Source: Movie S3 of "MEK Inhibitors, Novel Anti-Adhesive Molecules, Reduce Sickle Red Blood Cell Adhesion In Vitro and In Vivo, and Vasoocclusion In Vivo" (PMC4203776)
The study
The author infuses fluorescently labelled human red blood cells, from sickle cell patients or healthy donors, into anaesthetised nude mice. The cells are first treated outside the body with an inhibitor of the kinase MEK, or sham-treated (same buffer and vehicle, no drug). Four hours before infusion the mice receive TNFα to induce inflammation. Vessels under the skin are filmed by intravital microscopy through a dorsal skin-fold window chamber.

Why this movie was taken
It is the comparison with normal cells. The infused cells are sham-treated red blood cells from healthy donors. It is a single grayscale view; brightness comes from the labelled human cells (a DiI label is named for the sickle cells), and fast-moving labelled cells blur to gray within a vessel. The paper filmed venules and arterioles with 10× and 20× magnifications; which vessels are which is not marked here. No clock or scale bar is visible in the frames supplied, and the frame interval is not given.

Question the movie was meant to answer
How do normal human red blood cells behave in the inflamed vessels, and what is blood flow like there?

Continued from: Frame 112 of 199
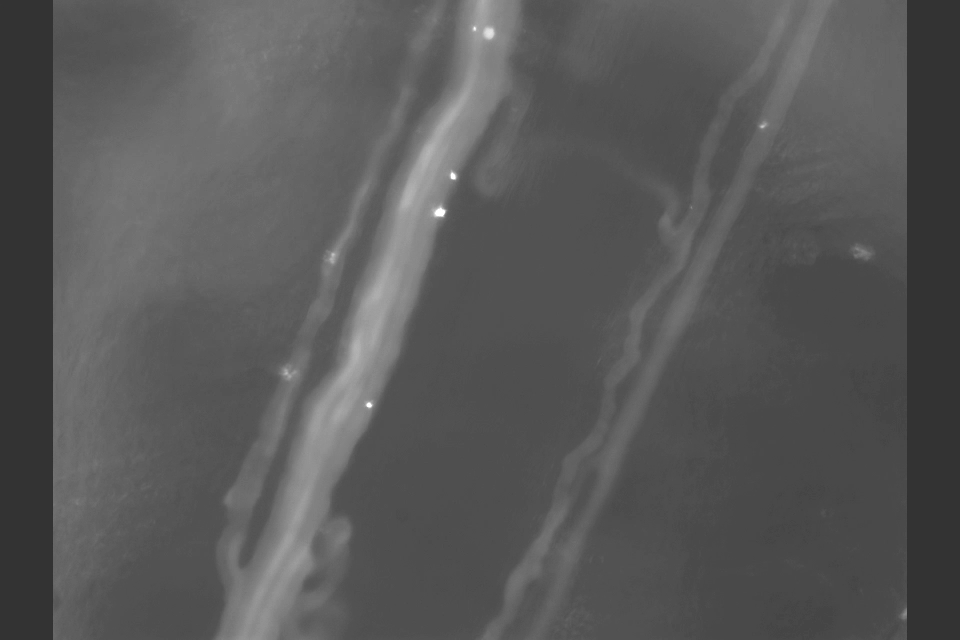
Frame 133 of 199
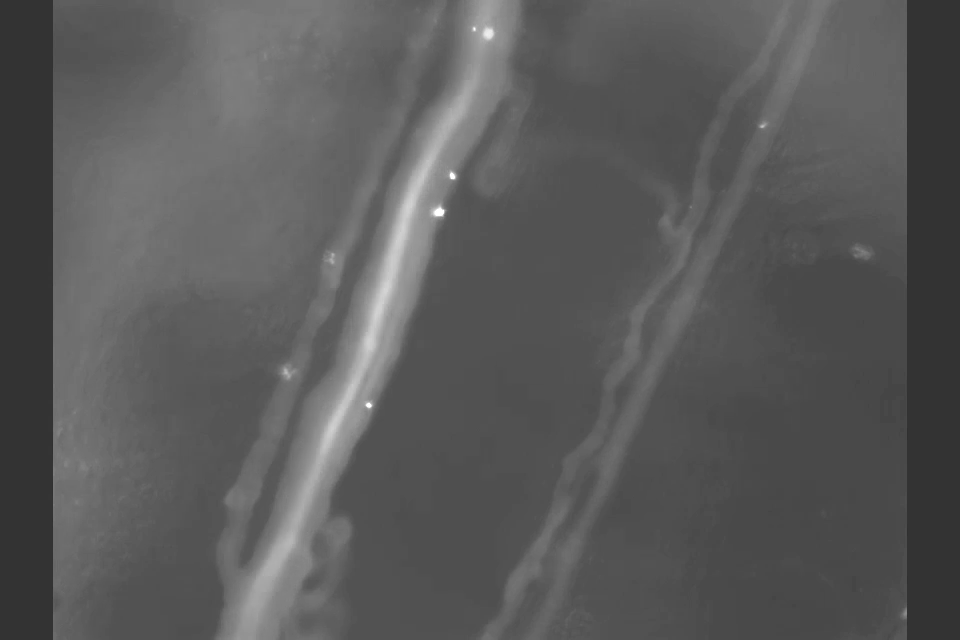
Healthy red cells complete further passages through the side vessel, again leaving no new captured cells. The group reaching the upper granular patch at frame 112 forms a strand between the patches and just past the lower one by frame 115. It runs through the terminal bend into the junction at frame 119. A fainter group follows into the lower bend by frame 122, and the bend has cleared by frame 124. The side vessel then stays evenly dim apart from a weak brightening near the upper patch by frame 133, probably because fewer labelled cells are entering.

In the wide vessel, mixed lanes give way to a narrow strand that is brightest upstream at frame 123 and near the junction by frame 126. After it fades, a denser axial stream fills the whole visible length by frame 133. Its undisturbed core fits fast laminar flow, with most labelled cells kept off the inflamed wall.

All held cells stay put, including the round one, supporting its continued attachment. The tiny bright spot beside it has been there since the first frame, before the round cell arrived, so it is not a recruited neighbour; whether it is a separate cell is unclear.

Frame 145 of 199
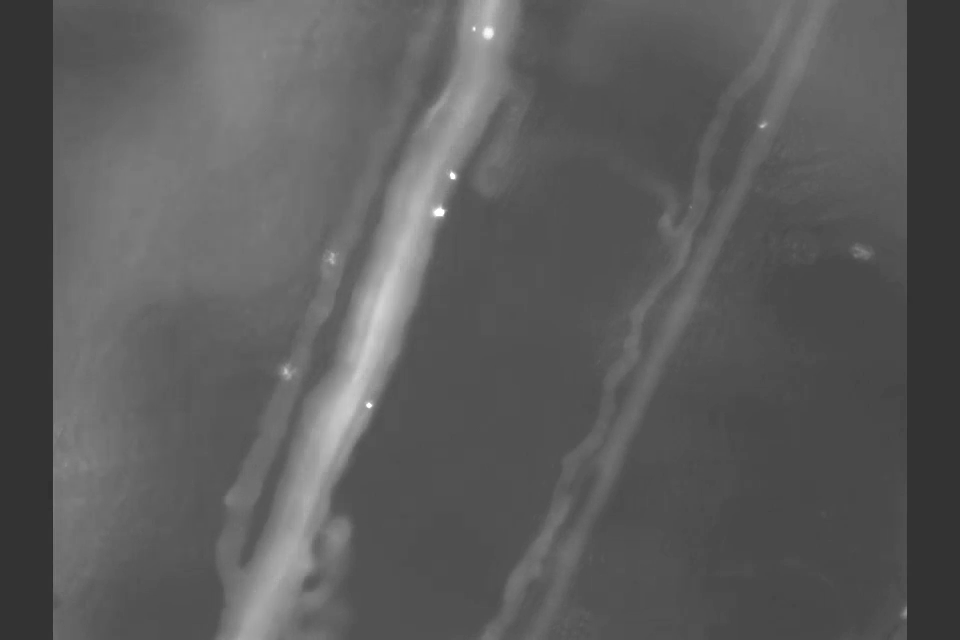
Two dense streams of healthy red cells pass down the wide venule in quick succession, and the inflamed wall captures none of them. The axial stream that filled the visible vessel at frame 133 has left its upper part by frame 135, with the core still bright from the lowest held cell to the junction, and it is gone by frame 137. At frame 139 labelled cells are spread diffusely across the lumen, presumably including slower layers near the endothelium, yet no new bound cell remains. A second stream tapers just past the lowest held cell at frame 141 and is brightest near the junction by frame 143. The repeated order supports the inferred flow direction, though the steps are too coarse to give a speed.

The side vessel's dim spell reflected uneven supply: another group lies below the lower granular patch at frame 135, reaches the terminal bend by frame 137, then clears.

All held cells stay put, including the one in the straight paired vessel, so the few existing attachments withstand ongoing flow.

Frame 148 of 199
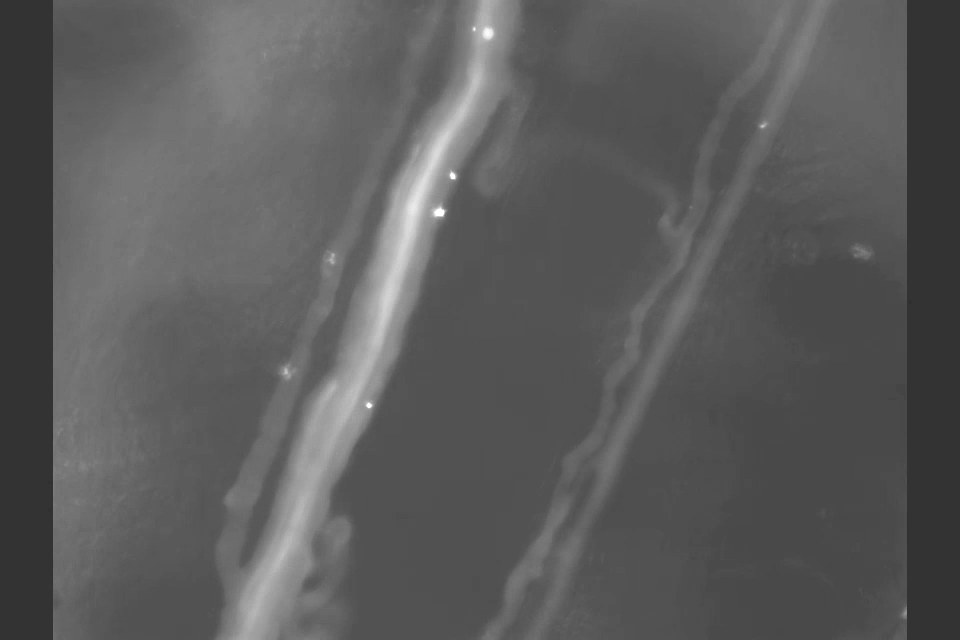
A fresh, narrow stream of healthy red cells has entered the wide venule, and again it runs along the axis instead of the inflamed wall. Through frame 147 labelled cells stay spread across the lumen, with a thin lane near the wall opposite the held cells. By frame 148 a dense core curves through the upstream bend and runs past the upper and middle held cells, fading toward the lowest. It stays narrow and follows the vessel's curve, as expected of orderly laminar flow.

The stretch near the junction brightens in the same step, probably from labelled cells already ahead of this stream, and a short streak appears along the wall opposite the lowest held cell. Frames 145–147 are nearly identical and may be repeats, so they do not show a pause in flow, and one step gives no speed.

The side vessel remains evenly dim, with no distinct group visible. All held cells keep their places, and none gains a neighbour.

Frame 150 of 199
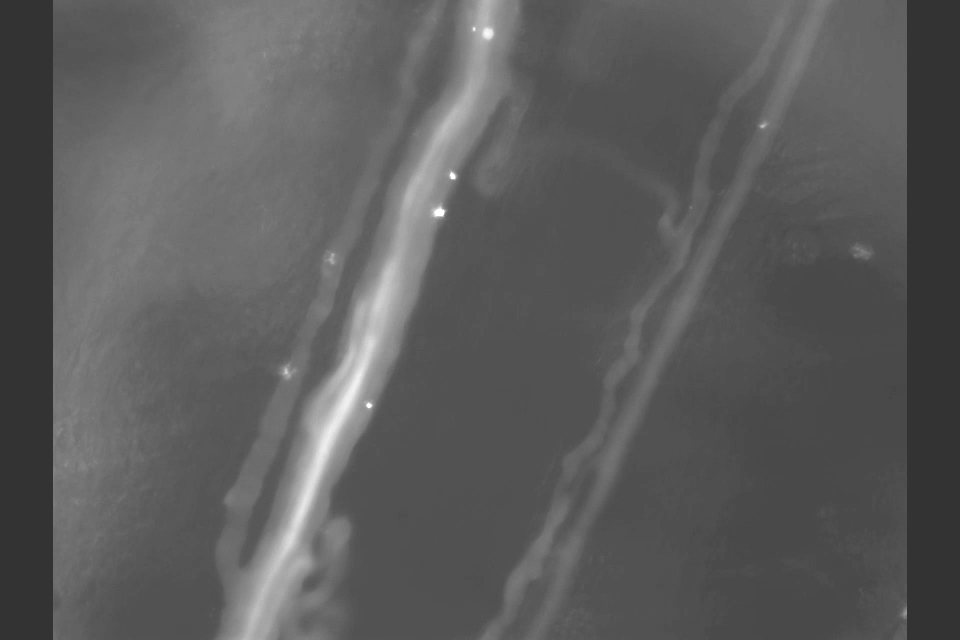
The stream of healthy red cells that entered the wide venule at frame 148 has been carried downstream, and the inflamed wall keeps none of it. Its dense core ran past the upper and middle held cells; by frame 150 it lies from just above the lowest held cell through the junction and out of view, leaving only a weaker, broader band of labelled cells upstream. This repeats the earlier order and fits the inferred flow direction. Frame 149 almost duplicates 148, so the shift again comes in one step and gives no speed.

Between the middle and lowest held cells, a faint second strand runs beside the core on the side-vessel side, probably a separate inflow lane not yet mixed in. The short streak along the wall opposite the lowest held cell is no longer distinct and leaves no bound cell, so those cells were passing rather than adhering.

The side vessel's uppermost stretch brightens slightly, perhaps a new group entering. All held cells keep their places without gaining neighbours.

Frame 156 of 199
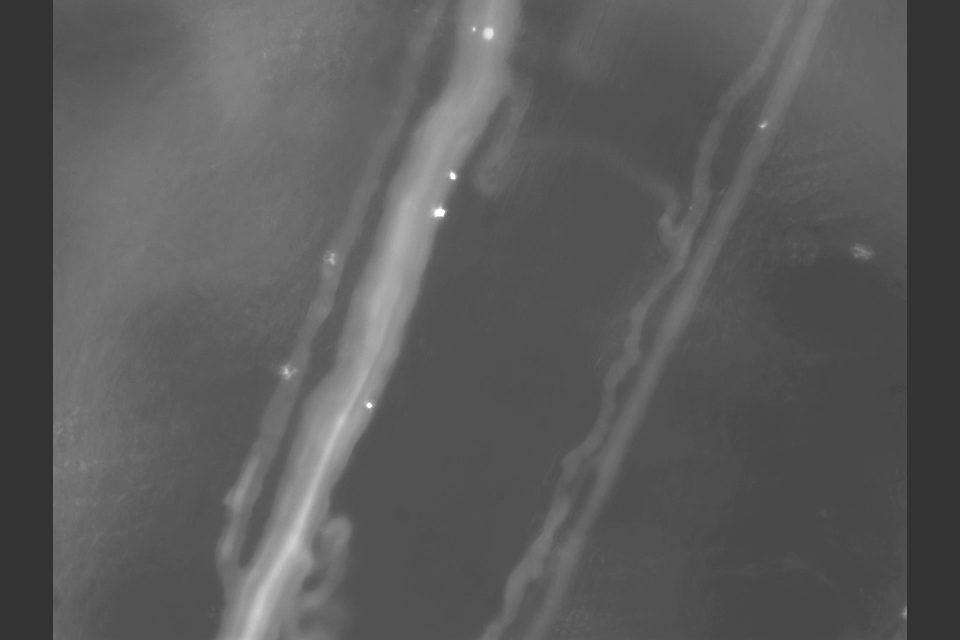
A new group of healthy red cells is draining through the side vessel, so the faint brightening of its uppermost stretch at frame 150 was probably their entry. By frame 152 they lie faintly along the upper stretch and just reach past the upper granular patch. They form a streak that passes the lower patch by frame 154 and have stretched into two thin strands through the lower bend by frame 156. None visibly lodges at either patch, and the order matches earlier passages.

In the wide venule, the previous dense core has left the junction by frame 152, and a broader stream tapers near the lowest held cell. By frame 154 labelled cells run the vessel's length, with a narrow strand upstream; by frame 156 the upper lumen is diffuse and a thin trailing strand runs from beside the lowest held cell to the junction. Cells thus slip past this attached cell again without joining it.

All held cells stay put, so the few attachments persist while flow continues and no new capture is visible.

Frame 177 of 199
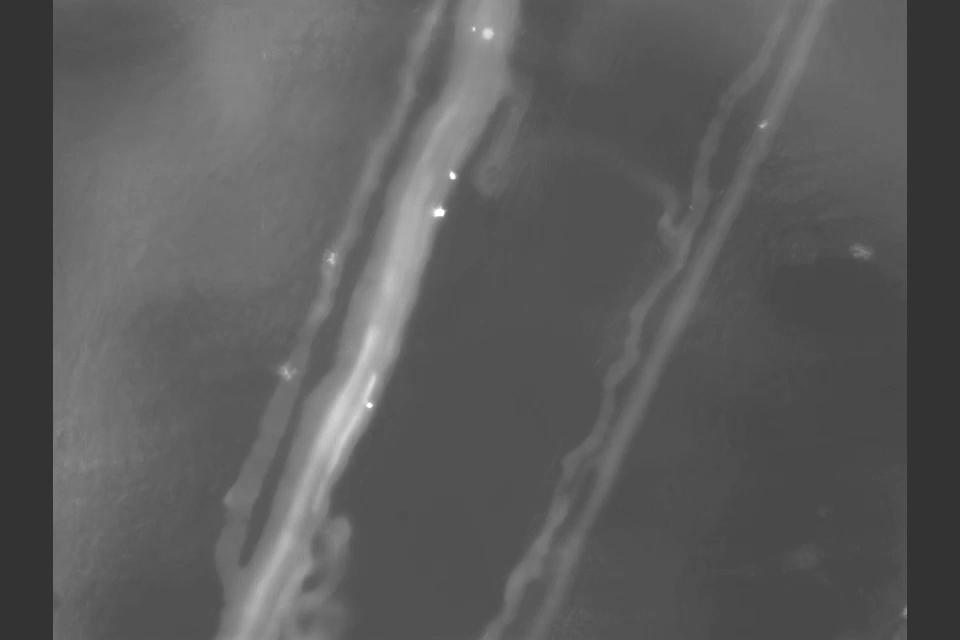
The inflamed side venule is still draining healthy red cells in pulses, with no sign of slowing. The group in its lower bend at frame 156 has gone by frame 159. The next runs between the granular patches and past the lower one at frame 163, reaches the terminal bend by frame 167, leaves only a faint trace there at frame 170 and is gone by frame 173. Earlier groups needed a similar number of frames, so resistance has probably not risen. Another now fills the upper stretch down to the upper patch.

In the wide venule, a thin strand at the upstream bend at frame 173 gives way by frame 175 to several dense, parallel strands running past the middle held cell, some close to its wall. By frame 177 similar strands surround the lowest held cell. One passes right beside that cell, and another lies close to the same wall farther downstream. This shift and their elongated shape fit cells being carried along beside the wall instead of binding to it, though it is not yet seen whether the last of them clear.

All held cells, including the one in the straight paired vessel, stay put, and no new arrest is established.

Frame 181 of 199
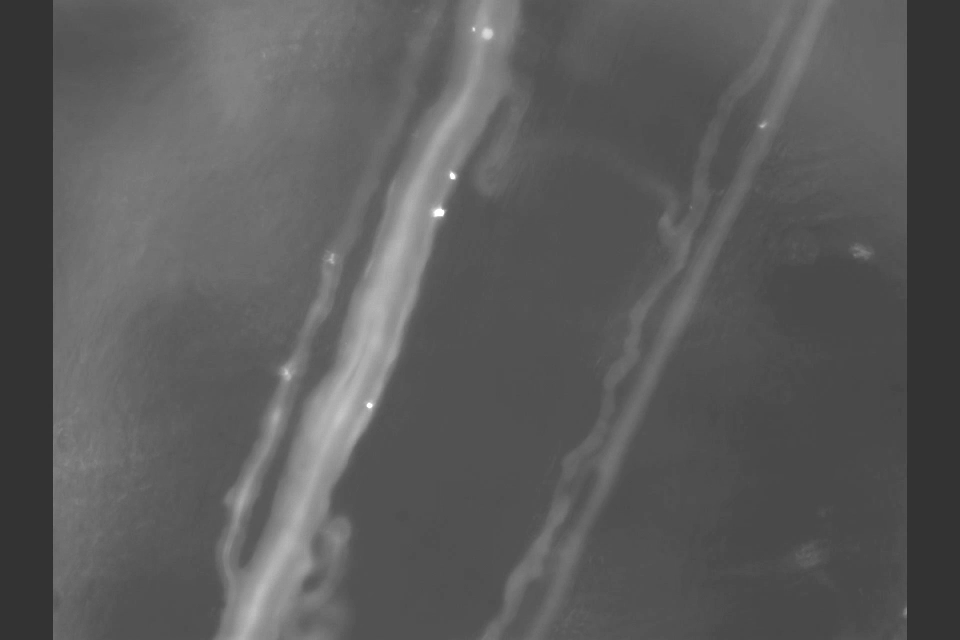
The dense strands of healthy red cells that surrounded the lowest held cell were passing, not binding: they are gone by frame 179, leaving that cell alone on the inflamed wall. A single, weaker axial strand replaces them, and by frame 181 the wide venule again carries several lanes. One runs thinly along the wall beside the held cell, while a new narrow stream curves through the upstream bend.

The side venule is draining its next group. Labelled cells that had reached the upper granular patch at frame 177 extend well past the lower one by frame 179, and by frame 181 form a thin strand through the terminal bend to the junction as the upper stretch dims. This is at least as quick as earlier passages, so resistance shows no sign of rising. The vessel's slimmer look probably reflects labelled cells confined to its axis, not constriction.

All held cells stay put, with no new capture visible.

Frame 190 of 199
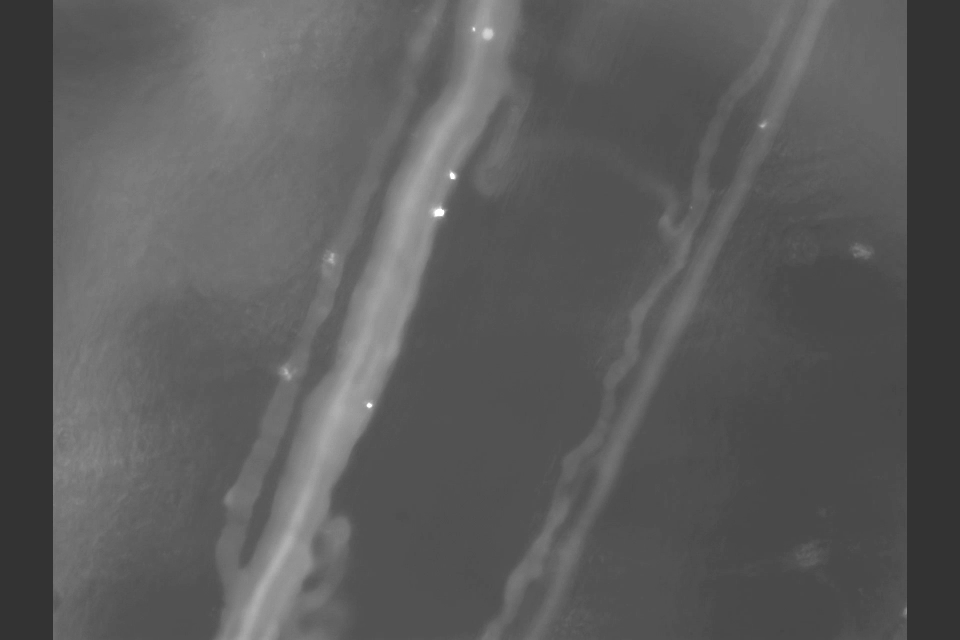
A few healthy red cells now travel right along the inflamed venular wall without being captured. At frame 183 they draw a fine, sharp line along the wall opposite the held cells, just upstream of the lowest one. By frame 185 a shorter streak lies farther down that wall, by frame 187 a soft bright segment lies just above the junction, and by frame 190 it has gone. If these are the same cells, the slow layer beside the endothelium is carrying them downstream without arrest, though the steps are too coarse to exclude separate groups.

In the centre, a dense stream ends just above the lowest held cell at frame 187, and the bright core lies at the junction by frame 190.

The side venule clears its group through the terminal bend between frames 183 and 187. Its lumen then looks evenly dim and full width, supporting the view that its earlier slimness was axial crowding, not constriction. All held cells stay put, with no visible new capture.

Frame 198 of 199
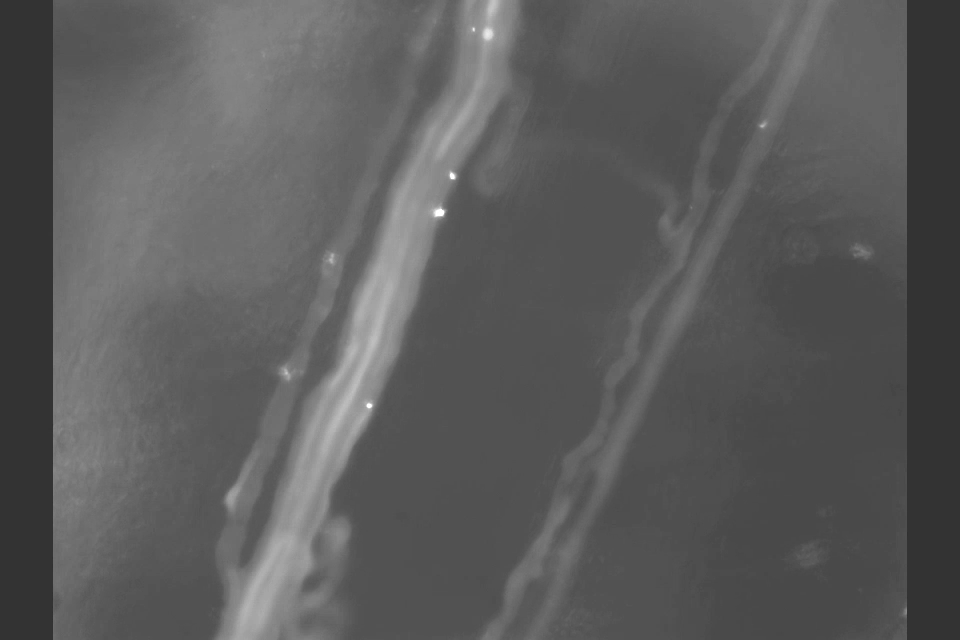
Healthy red cells are still streaming through the inflamed venules as the movie ends, with no new arrest visible. In the wide venule, the bright core at the junction gives way by frame 193 to an axial stream reaching just past the lowest held cell. A denser stream occupies that stretch at frame 197, and by frame 198 it has resolved into parallel strands continuing through the junction, with another narrow strand at the upstream bend. These lanes fit orderly laminar flow.

In the side venule, labelled cells appear just below the lower granular patch at frame 194, form a strand toward the terminal bend by frame 197, and reach the junction by frame 198. Some brighten a small bulge on the outer wall, perhaps in slower flow or from a small inlet; too little time remains to tell whether they clear.

All the held cells stay put, without neighbours accumulating. TNFα-inflamed endothelium thus holds only a handful of cells here, too few to disturb flow visibly, probably because healthy red cells have little adhesive activity.

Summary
Labelled healthy red cells circulate through TNFα-inflamed subcutaneous vessels, and nearly all pass without sticking. The wide vessel, probably a venule, receives inflows carrying different numbers of labelled cells. These run side by side as laminar lanes and pass downstream as boluses (for example frames 87–91 and 133–137). The narrow side vessel drains into it in repeated pulses (51–59, 74–82, 112–123, 177–187), which advance about as far per step late in the movie as early. The wavy vessel supplies it too: groups divide at the hairpin bend, and part of each crosses the arching capillary and looping branch into the wide vessel (3–17, 40–49). Later the wavy vessel stays evenly filled.

Three cells are held along one wall of the wide vessel from frame 1 to 198. A larger round cell appears by frame 13, slides about half its width and then holds its place, dimming by roughly 40%. A small spot appears in the straight vessel at frame 64, slides along the wall and stops by frame 68. These are the only two new arrests I can establish. Passing cells slide beside held cells (110–112, 175–179) without joining them. Weak adhesiveness of healthy cells, and axial flow that keeps many off the wall, probably explain this. Frame number is the only clock, so absolute speeds are unknown; the wide vessel's stream advances about twice as far per step as the side vessel's groups.

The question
Normal red cells mostly flow freely through these inflamed vessels, and blood flow continues to the end without visible stasis or blockage. Cells near the wall travel slowly but clear: one group at frames 43–47 moves at about one-sixth of the axial rate, and other wall lanes leave no cells behind (99–102, 108–112, 175–179; probably 183–190). Adhesion is rare rather than absent: three cells are held from the start, and two more stop by about frames 26 and 68.

The movie answers clearly for this field, but only partly in general. It shows one region, without absolute velocities, confirmed vessel types, proof that every held object is a red cell, or a direct check of endothelial activation. In the companion movie of sham-treated sickle cells, stationary bright cells stud most vessels in every field, against a handful here, although fields and possibly magnification differ. Other work found that the kinase ERK1/2, which promotes sickle red cell adhesion through ICAM-4, is constitutively active in sickle but not in normal red cells [PMC3558407]; this movie does not report it.

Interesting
1. The large round cell stops next to a tiny bright spot already present in frame 1, then dims while that spot dims far less. The spot may mark a sticky patch of endothelium, or the two may only overlap in projection; the dimming could mean flattening or dye loss. The arrest and dimming are fairly certain, the link and cause weak. Confocal depth imaging with leukocyte, platelet and E-selectin labels would identify the cell and test for local adhesion molecules.

2. The wavy vessel divides at the hairpin bend, and the second group (frames 7–17) goes almost wholly across to the wide vessel while the first is shared. Supplying a branch is what an arteriole does, but a link between two venules could do the same. The one cell that slid in the neighbouring straight vessel moved in the wavy vessel's flow direction, which weakly argues against an arteriole–venule pair with opposite flows. The route is certain, the vessel types are not. Smooth-muscle staining and line-scan velocities would settle them.

3. Granular patches stay on the side vessel while cells stream past them. They may be perivascular macrophages, perhaps holding dye or autofluorescent material. Their persistence is certain, their identity a guess. Imaging before infusion, then staining for macrophage markers and human red-cell glycophorin A, would separate these possibilities.

